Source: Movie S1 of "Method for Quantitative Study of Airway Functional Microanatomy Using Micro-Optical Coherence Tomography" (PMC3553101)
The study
The authors use micro-optical coherence tomography (μOCT), a label-free reflectance method with about 1 µm axial and 2 µm lateral resolution, to image living airway epithelium in culture and in excised trachea, and test whether it can measure airway surface structure and function.

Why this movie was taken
It is the representative recording of a primary human bronchial epithelial (HBE) culture from a normal donor, grown on a permeable support until fully differentiated, without drug or dye. It is one cross-sectional (X-Z) view, lit from the apical side, in greyscale; brighter means more reflected light. The paper gives the order from top to bottom as air (no signal), mucus, periciliary liquid containing cilia, and epithelial monolayer; the frames themselves do not label these layers. The printed clock runs from 0 to 59.0625 s over 190 frames, so about 0.31 s apart, although the caption calls it real-time. The vertical scale bar is 10 µm.

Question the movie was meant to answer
What can be seen, without labels, of the layers at the surface of a living airway culture, and what motion, if any, occurs in each?

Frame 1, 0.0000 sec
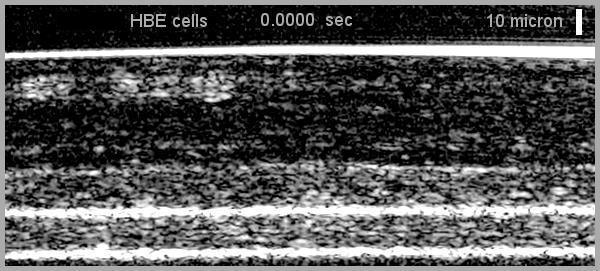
This is a human airway lining rebuilt in culture: ciliated and mucus-secreting cells form a sheet on a permeable support, fed from below and exposed to air above. In healthy airways, secreted mucins form a gel that traps particles, while ion and water transport maintain the thin periciliary liquid in which cilia beat, typically several to over ten times a second, pushing the mucus along. The recording asks whether intrinsic reflectance alone can reveal these layers and their motion.

At the start the culture holds a continuous, deep liquid covering, roughly 45 µm by the scale bar, between the strongly reflecting air–liquid surface and the cells. Mucus in its upper part is uneven: brighter clumps on one side probably mark denser mucin aggregates or trapped cell debris. The dimmer zone below has no sharp mucus–periciliary boundary; cilia should occupy its lowest several micrometres, but I cannot pick out individual ones. The epithelium begins at the abrupt rise in scattering and is about 17 µm thick. The two intense lines beneath are probably the faces of the support.

One frame cannot show transport. Rates will need caution: by the printed clock the images are 0.31 s apart, too sparse for normal ciliary beating, but that is exactly ten times the 0.03125 s step printed on two companion recordings, so it may be a misplaced decimal.

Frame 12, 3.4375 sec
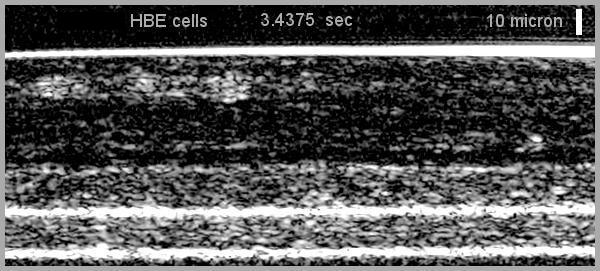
The mucus is being transported along the epithelium as a cohesive layer. Its three dense clumps advance together in one direction at a steady pace, about 0.58 µm from one image to the next, keeping their depth and spacing, as expected if entangled mucins form an elastic gel that holds trapped material. The cells and support stay put, so this is movement over the tissue and not drift of the whole culture. If the lateral scale matches the vertical bar, the speed is about 1.8 µm/s by the printed clock, slow compared with healthy airway clearance; it would be normal if the images were really ten times closer in time.

A reflective particle only about 10 µm above the cells keeps nearly the same pace. This suggests that the moving layer reaches well into the dimmer zone, which is therefore not all periciliary liquid. Below it, faint streaks recur about 8 µm above the cells, over a darker gap. Within the gap, small reflections appear over the same two groups of cells at 1.88 and again at 3.13 s, while the gel moves on. These are probably cilia, the likely motor, with periciliary liquid around them; two appearances cannot yet exclude speckle, and another fluid flow remains possible.

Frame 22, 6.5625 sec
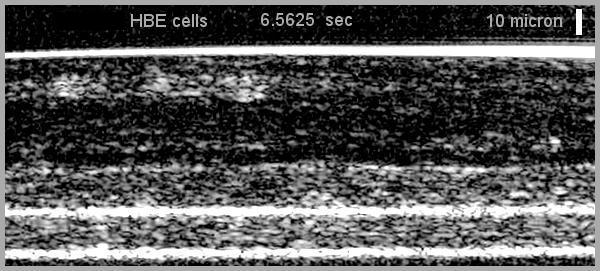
The ciliated cells now give the first direct view of the motor beneath the mucus. Short slanted reflections span the dark gap between the epithelium and the faint streaks about 8 µm above it. One near 4.1 s leans one way, and at almost the same place about 0.3 s later a curved one leans the other way. It is gone by 5.0 s, and another patch appears there near 5.9 s. Together with 1.88 and 3.13 s, this group of cells has now flashed four times at spacings of four to five images. Such regular reappearance over the same cells while the mucus moves past indicates structures anchored to the epithelium. Their height fits human cilia, roughly 7 µm long, so these are most likely ciliary tufts caught at different beat phases. That strengthens my earlier reading of the gap as periciliary liquid. How many true beats pass between images depends on the clock, so the frequency stays open.

Above, the mucus clumps and the deeper particle advance about 6–7 µm, still near 2 µm/s by the clock, so the gel continues to move as one body over stationary cells.

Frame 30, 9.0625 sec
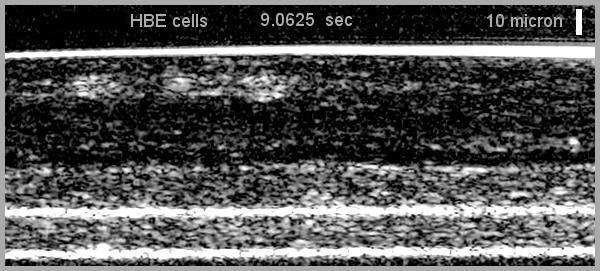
The ciliary layer now shows a rhythm. About 8 µm above the cells, a bright horizontal reflection appears at 6.88, 7.81 and 8.75 s at nearly the same place, and another over cells farther upstream appears at the same times; both are weaker or absent between. The mucus travels several micrometres meanwhile, so these reflections are tied to the cells, as ciliary tips reaching the same beat phase would be.

The mucus moves as one body, about 7 µm in 2.5 s. The apparent 2.8 µm/s is not an acceleration: four of the eight steps are almost exactly double the usual 0.58 µm at every depth, as if single images are missing, and the rest are unchanged. The gel therefore probably keeps its steady pace.

Allowing for those gaps, the tip-height flashes are five and then four image intervals apart. The upstream group of cells fits too: its reflections halfway down the periciliary gap, at 1.88, 3.13, 4.38, 5.94, 6.88 and 8.44 s, fall 4, 4, 5, 4 and 8 intervals apart, all near multiples of about 4.2. Speckle would not keep such time, so these cilia are beating; whether each interval holds a fraction of a beat or several depends on the true image rate.

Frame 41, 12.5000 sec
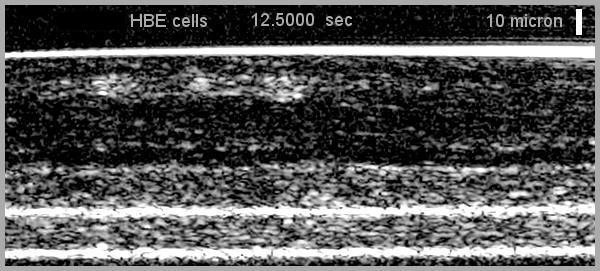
The mucus gel continues to glide as one piece. All three clumps advance about 7.5 µm in 3.4 s, near 2 µm/s on the same scale assumption. One step, between 9.38 and 9.69 s, is three times the usual length at all depths and is probably two missing images; otherwise the gel keeps about 0.58 µm per image, so neither a surge nor a slowing is needed. The deeper particle keeps pace until it reaches the edge of the view, so the gel shows little shear with depth, which fits a drive from below.

At ciliary-tip height, a bright reflection appears at 9.69 s above a short slanted trail toward the cells. It is absent at 10.31 and 10.63 s, strong again almost in place at 11.25 s, then smaller and about 3 µm upstream at 11.88 s. Mucus moves only downstream, and this lies over cells that flashed rhythmically before, so it is most likely an anchored tuft sampled at different beat phases. The cells below stay still.

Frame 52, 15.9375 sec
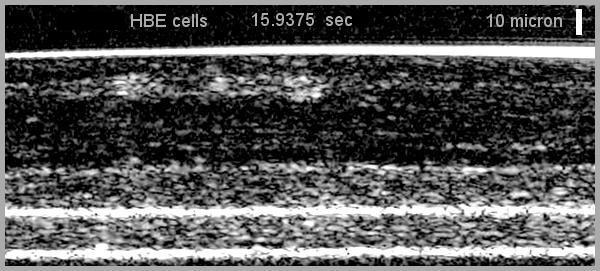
The mucus gel keeps moving as one body over stationary epithelium. All three clumps advance roughly 7.5 µm in 3.4 s. Two doubled steps between 15.0 and 15.6 s make the second half look faster, but they again resemble missing images, so the pace is probably unchanged. A second reflective particle, about 18 µm above the cells, has entered from upstream and moves about as far as the clumps, so coherent transport still extends into the dim middle zone.

Nearer the cells, small reflections at 13.75 s interrupt the periciliary gap, and over one group they recur at 15.0 and 15.94 s, four and then five image intervals apart once the gaps are counted. At 14.38 s one lies about halfway across the gap and a brighter one at ciliary-tip height; the bright one is gone 0.3 s later. This recurrence fits cilia. Farther downstream, tip-height reflections persist in two patches. The more upstream one advances at the gel's pace, so it is probably mucus at the gel's lower edge, skimming the ciliary tips; the other lies over cells that also flash within the gap, so mucus and cilia may both contribute.

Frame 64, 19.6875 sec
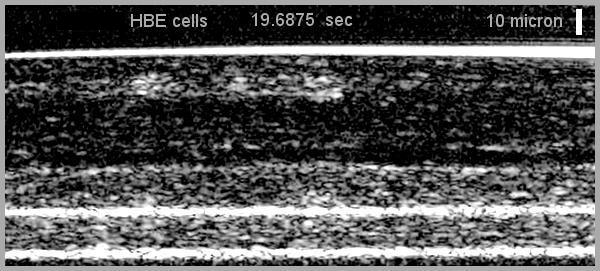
The mucus gel continues its coherent transport over stationary epithelium. All three clumps and the reflective particle about 18 µm above the cells advance roughly 7.5 µm in 3.75 s, about 2 µm/s on the same scale assumption, with no clear surge or pause beyond one probable missing image. Speed is thus unchanged, which fits a sustained drive.

At 17.19 s, compact reflections lie about 4 µm above the cells, halfway across the periciliary gap, at several separate places along the culture. They are missing 0.6 s before and after, so they are not material carried steadily by the gel. Two of these places flash together again at 18.75 s, five image intervals later. Several tufts at a similar beat phase are the likely source, though two coincidences cannot show that they are coordinated.

Farther downstream, the main tip-height patch stays visible and travels about as far as the clumps. That strengthens its reading as mucus at the gel's lower edge, probably close to where cilia push, and shows the gel moving almost unsheared down to ciliary-tip height.

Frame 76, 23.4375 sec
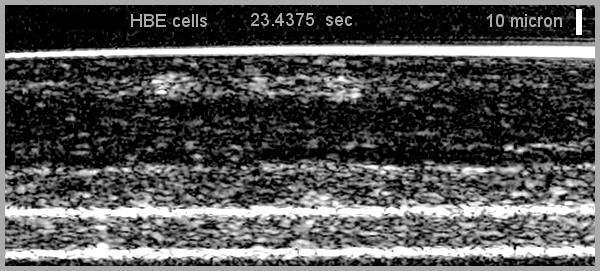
The mucus gel keeps gliding as one body over stationary epithelium. All three clumps and the particle about 18 µm above the cells advance roughly 7 µm in 3.75 s, about 1.9 µm/s on the same scale assumption and without a surge. Its forward steps swell and shrink slightly about every five to six images, close to the ciliary rhythm, as a gel nudged by beating cilia would do.

Beneath it, over one group of cells, a compact reflection recurs within a few micrometres of the same spot. It sits near ciliary-tip height at 19.69 s, about 4 µm above the cells and slightly downstream at 20.31 s, then back at tip height and upstream at 20.94 s. After fading, it returns near tip height and is brightest at 22.81 s. Moving upstream against the mucus argues for anchored cilia caught at different beat phases.

The tip-height patch farther downstream goes on advancing with the gel overall, and it splits and shifts as it reaches cells that flash within the gap. It is probably carried mucus whose reflection now mixes with that of beating cilia.

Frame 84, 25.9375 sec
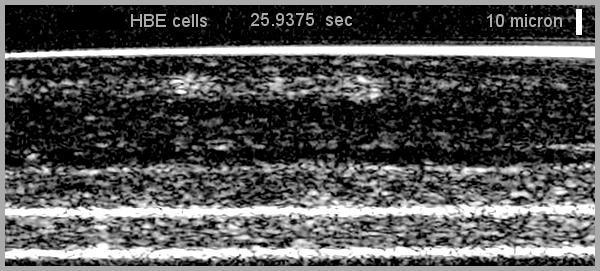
The mucus gel probably keeps its steady pace, still as one body, although it seems to hurry. All three clumps and the particle about 18 µm above the cells advance roughly 7–8 µm in 2.5 s, near 3 µm/s by the clock. Five of the eight steps, however, are about double the usual length at every depth and the others are normal, the pattern expected from single missing images. A changed drive or resistance would be unlikely to act in whole steps like this. The epithelium stays still.

At ciliary-tip height, the downstream patch no longer moves smoothly: its upstream end lies farther downstream at 24.38 s, back near its starting position by 25.0–25.63 s, then downstream again at 25.94 s. It has now reached cells that flash repeatedly within the gap, so anchored cilia at different beat phases, mixed with mucus passing over them, are the best reading. Elsewhere, a compact reflection about 5 µm above the cells at 25.63 s is gone 0.3 s later, consistent with a passing tuft.

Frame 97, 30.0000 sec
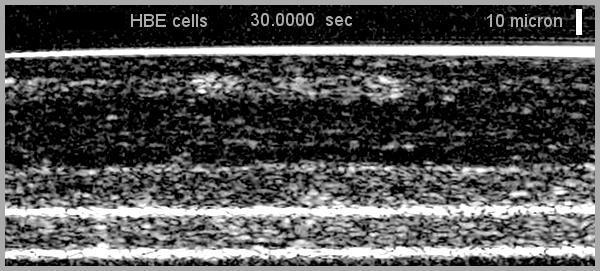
The mucus gel moves at about 2 µm/s by the clock. Its three clumps and the particle about 18 µm above the cells each advance roughly 8 µm in 4.1 s, with one doubled step, near 29 s, that again looks like a missing image. The epithelium stays still. At the end, a new bright aggregate is just entering from upstream at the clumps' depth.

Over one group of cells beneath the first clump, short reflections recur in different postures. At 26.56 s a slanted patch lies close to the cell surface; at 28.75 s a trail slopes from about ciliary-tip height down toward the cells on its downstream side; by 30 s a low slanted patch is back near the first site. Anchored cilia, alternately extended and folded low, would do this, and these are the cells that flashed so regularly earlier.

Two tip-height patches differ. Beneath the third clump, one drifts downstream at the gel's pace, so it is probably mucus at the lower edge. Farther downstream, the other shifts irregularly and then fades over cells that flash within the gap, better fitting cilia, perhaps with mucus among them.

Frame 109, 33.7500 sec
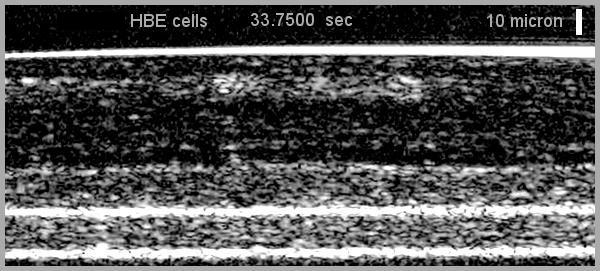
The mucus gel remains one coherent, moving body over stationary epithelium. Its three clumps and the particle about 18 µm above the cells each advance roughly 8 µm in 3.75 s, about 2.2 µm/s by the clock; two doubled steps around 32.3 s, probably missing images, account for the faster second half. The bright aggregate that entered from upstream at the clumps' depth keeps their pace, so new mucus is being carried in as older mucus moves on.

The tip-height patch beneath the third clump also continues downstream at the gel's speed, which supports its reading as mucus at the lower edge, probably close to where cilia push. Beneath the first clump, a compact reflection lies at tip height at 33.13 s; by 33.75 s a short slanted one has appeared below it, just above the cells. Together they nearly bridge the periciliary gap, as a ciliary tuft caught mid-beat would. Tip-height reflections have stayed over these same cells since early in the recording while mucus passed, which favours cilia.

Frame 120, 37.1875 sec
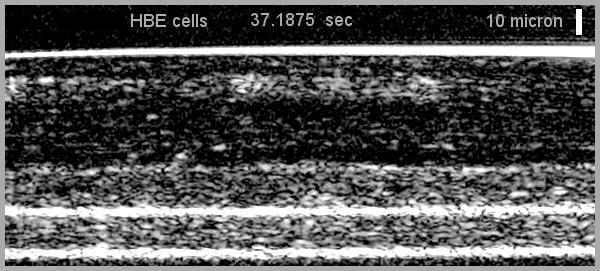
The ciliated cells upstream of the first clump give the clearest sign in this interval of structures changing posture under the mucus. Over one group, a low slanted reflection at 34.38 s is followed at 35.00 s by a compact bright one at ciliary-tip height, about 7 µm up. A trail down toward the cells appears there by 35.94 s, and low patches recur nearby at 36.56 and 37.19 s. Slightly downstream, a tip-height reflection at 35.63 s is absent or weak at 35.94 and 36.56 s, then returns almost in place at 37.19 s, while the gel has moved about 3 µm. Farther upstream, another group flashes within the gap at 35.63 and 37.19 s, five images apart. Anchored tufts sampled extended and bent best explain this.

The gel still glides as one body. Clumps, deep particle and incoming aggregate advance about 7 µm in 3.4 s, a steady 2 µm/s by the clock. Another reflective aggregate is entering behind them. The tip-height patch beneath the third clump moves downstream with the gel without a break, so it is most likely carried mucus at the gel's lower edge.

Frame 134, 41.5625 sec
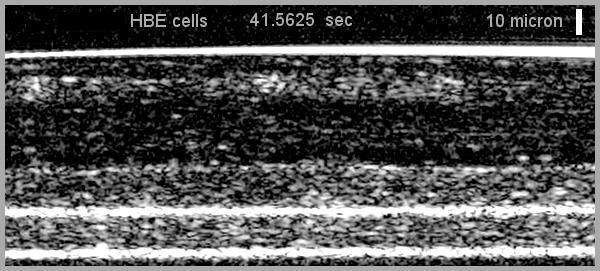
The ciliated cells give stronger evidence of anchored, moving structures beneath the mucus. Over one group upstream of the first clump, a reflection at ciliary-tip height is present at 37.19 and 37.81 s, is lost in between, and returns at 40.94 and 41.56 s within a few micrometres of the same spot. The gel travels about 9 µm meanwhile, so carried material would have moved on. Slightly upstream, the low patch of 37.19 s is replaced at 38.75 s by a steeper trail rising from the same cells. Near the downstream edge, a tip-height reflection at 40.94 s gives way 0.6 s later to patches only 3–4 µm above the cells. Tufts sampled extended and bent explain these changes best.

The clumps, deep particle and incoming aggregates still advance together, averaging about 2 µm/s by the clock. One long step just before 41.56 s, shared at all depths, is probably another missing image and not a quickening, while the epithelium stays still. The patch beneath the third clump still advances with the gel, which leaves the non-flickering stretch of epithelium below it without any anchored tip-height signal: ciliated groups and quiet stretches alternate along this culture.

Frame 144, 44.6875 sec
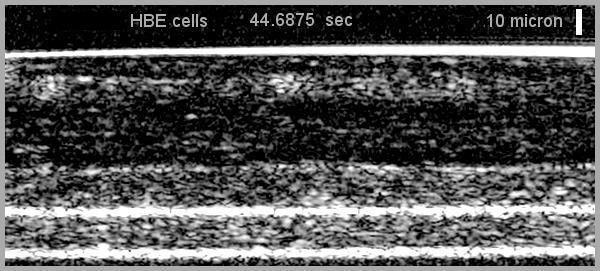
Beneath the most upstream aggregate, the ciliated cells show a repeatedly anchored structure close to their surface. A short upright reflection reaches about 5 µm above one spot at 42.19 s and is lower at 42.50 s. At 43.13 s it appears as a slanted patch extending upstream, and at 44.06 s it is rounded and taller again before sinking by 44.69 s. It stays mostly within about 1 µm while the mucus moves roughly 6 µm, so it is probably a ciliary tuft sampled upright and bent, although speckle may add to the changes.

Just above it, a faint patch 8–9 µm over the cells drifts downstream at close to the gel's pace until 44.06 s, then broadens. It is more likely mucus at the gel's lower edge, which would place the mucus–periciliary boundary near ciliary-tip height here.

The clumps and deep particle together average about 1.8 µm/s by the clock over stationary epithelium. No long steps occur, so this is the gel's ordinary pace.

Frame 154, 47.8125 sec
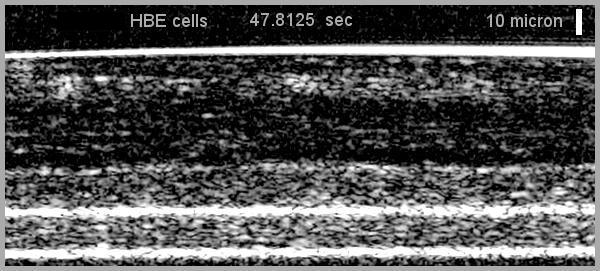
The mucus gel continues to be transported as one cohesive body over stationary epithelium. The clumps, the particle about 18 µm above the cells and the incoming aggregates each advance roughly 6–6.5 µm in 3.1 s, averaging 2 µm/s by the clock. The one long step, between 45.63 and 45.94 s, is double the usual length at all depths and is probably a missing image, so no change of drive is needed. Behind the aggregates, a more diffuse patch of mucus now enters nearer the air surface, so denser mucus is not confined to one depth.

The tuft proposed beneath the most upstream aggregate does not clearly rise again; its site stays bright and nearly flush with the cells, so some of that signal may be apical cell surface. Elsewhere, slanted patches low in the periciliary gap at 45.94 and 47.19 s appear over the group of cells upstream of the deep particle that flashed rhythmically before. They are four images apart, which fits the same tuft returning to the same phase.

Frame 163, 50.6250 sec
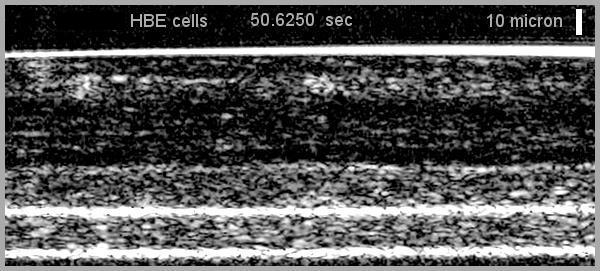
The mucus gel glides at its usual pace throughout, moving as one body. Until 50.0 s, the first clump and the particle about 18 µm above the cells advance roughly 4 µm in 2.2 s, just under 2 µm/s by the clock. In the next 0.6 s everything above the cilia jumps about 3 µm, while the epithelium stays still. The two steps involved are close to two and three times the usual step, so this is most likely a gap of about three missing images and not a surge of the gel.

Below the deep particle, a tip-height reflection about 8 µm above the cells at 48.75 s fades, then returns almost in place at 50.63 s, although the gel has moved over 5 µm. Anchored cilia explain that better than carried mucus. Slightly upstream, a stacked pair spans the upper periciliary gap at 49.69 s. The same cells also flashed at 48.44 s, four images earlier, which makes a returning ciliary tuft likelier than speckle.

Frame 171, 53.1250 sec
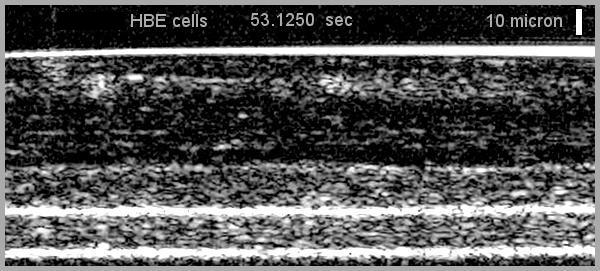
The ciliated cells below the deep particle now give one of the better separations between anchored and carried material. At 50.63 s a reflection at ciliary-tip height lies almost directly beneath that particle. By 53.13 s the particle has moved about 6 µm on, while a slanted reflection 7–8 µm above the cells occupies nearly its original site, after varying in shape and brightness. Gel would have carried it away, so these are probably the tips of an anchored ciliary tuft.

About 12 µm upstream, a compact tip-height reflection at 51.88 s gives way to a low slanted patch at 52.19 s. By 52.81 s a trail descends toward the cells on its downstream side, and it is gone 0.3 s later. This group has flashed rhythmically before, so a tuft swinging between opposite slants is the best reading.

The clumps, deep particle and streaks about 13 µm above the cells move together about 6 µm over stationary epithelium. Two doubled steps early on again look like missing images, so the underlying pace is unchanged.

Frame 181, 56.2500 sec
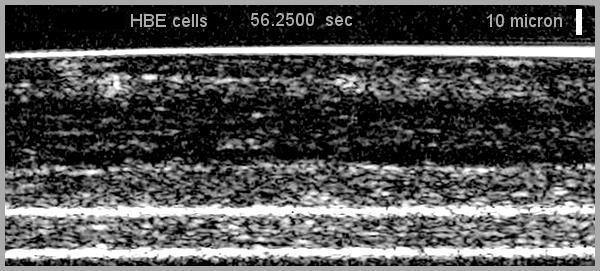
The ciliated cells below the deep particle again show what looks like an anchored tuft sampled in different postures. A reflection about 8 µm above the cells at 53.13 s weakens, and at 54.06 s a stacked pair spans about 5–9 µm of height slightly downstream. By 54.69 s a bright tip-height reflection is back within about 1 µm of the original site, although the gel has moved on by 2–3 µm. At 55.63 s two compact reflections lie deep in the periciliary gap, one near this site and a brighter one about 10 µm upstream. Both are gone by 56.25 s. The brighter one lies where cells also flashed at 54.38 s, four images earlier, which fits a tuft returning to the same beat phase. The tip-height patch at 56.25 s has shifted downstream, so it could include carried mucus.

The clumps, deep particle and streaks about 13 µm above the cells all advance roughly 6 µm, near 2 µm/s by the clock and with no long steps, over stationary epithelium. The mucus gel thus keeps moving with little shear almost down to ciliary-tip height, as expected if cilia push on its lower edge.

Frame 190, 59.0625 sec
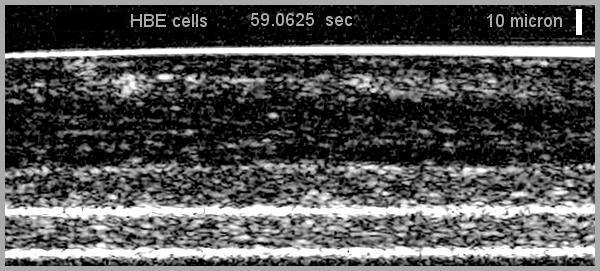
The mucus gel ends the recording as it began, carried as one cohesive body over stationary epithelium. The clumps, deep particle and streaks about 13 µm above the cells advance roughly 5.5–6 µm in 2.8 s, about 2 µm/s by the clock, with one probable missing image and no surge.

Upstream of the deep particle, a rounded reflection in the periciliary gap, 5–6 µm above the cells at 56.88 s, gives way to a compact one at tip height, then a low slanted trail at 57.50 s. The rounded form returns within about 1 µm at 58.13 s, although the gel has moved over 2 µm, and is gone by 58.75 s. With 54.38 and 55.63 s, this group has now flashed four times exactly four images apart, so it is an anchored ciliary tuft keeping time. A brighter patch about 9 µm up keeps the gel's pace from 57.50 to 58.13 s, so it is probably mucus.

Reflectance thus shows sustained mucus transport over rhythmically beating cilia. It gives the beat per image, not a secure frequency in hertz while the clock is doubtful, and it does not prove that cilia drive the gel.

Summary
In airway lining, entangled mucins form a gel that traps material while ciliated cells, beating in a thin periciliary liquid, propel it. In this normal-donor culture, the gel moved one way over stationary epithelium throughout. The first clump travelled about 125 µm in 59 s by the printed clock, if the lateral scale matches the vertical bar. The pace was nearly constant, about 0.58 µm per image (1.85 µm/s by the clock). Apparent accelerations, including the jump at 50.0–50.6 s, consist of steps two or three times the usual length, most likely 26 or so missing images. Clumps, deep particles and material down to about 7–8 µm above the cells kept the same pace. New aggregates entered from about 30 s. Beneath the gel, separate groups of cells flashed rhythmically at fixed sites, every 4.2 to 6.2 image intervals depending on the group: beating ciliary tufts. Other stretches stayed quiet. That cilia drive the transport is still inferred.

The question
The movie answers most of it. Air, a deep mucus covering and epithelium are distinguishable in every frame; two intense lines below are probably the faces of the support. Mucus motion is clear when 0, 15.94, 30.00, 47.81 and 59.06 s are compared, while the epithelium stays still. Motion also marks the periciliary layer, which brightness alone does not: reflections above about 7 µm are carried, those below about 5 µm are anchored. Within it, tufts alternate between opposite slants (4.06 and 4.38 s) and keep time (54.38, 55.63, 56.88 and 58.13 s), with a rhythm that sharpens when the missing images are allowed for, so speckle is not an adequate explanation. Absolute rates are uncertain. The clock's 0.3125 s step is ten times that on two companion recordings, and tufts that stay so regular would be surprising if sampled only every few beats. If the step is really 0.03125 s, the strongest tufts beat near 7.5 Hz and mucus moves near 1.1 mm/min, close to human bronchial explants (about 8 Hz, 0.8–1.6 mm/min; PMC11444503). Taken literally, the clock makes transport slow and leaves beat frequency unresolved.

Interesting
First, the gel's forward steps swell and shrink about every 5.3 image intervals, within the range of the ciliary rhythms. The sway grows from about 0.05 µm in the upper mucus to 0.1 µm near the ciliary tips, and is absent from the epithelium. An elastic gel nudged from below would do this, and it is the best evidence here for ciliary drive. I am confident of the sway, less of its cause. Imaging with a verified clock while slowing cilia reversibly should slow sway and transport together.

Second, neighbouring ciliated groups about 8–12 µm apart repeat at different rates, about 0.16, 0.21 and 0.24 cycles per image, yet the gel above moves as one body. Many unsynchronised tufts may average into a steady push, with quiet stretches simply carried over. The different rates are clear, the averaging is a guess. Mapping beat phase with faster imaging alongside bead transport would test it.

Third, all three original clumps become dimmer while travelling on, the second and third most visibly by 47.8 s. Mucin could be dispersing or swelling, but movement out of the imaging plane is equally likely. My confidence in a biological change is low. Repeated volume scans of labelled mucus would separate these. Denser aggregates mostly ride 10–18 µm below the air surface, but a later diffuse one arrives nearer the surface, so any layering is loose.

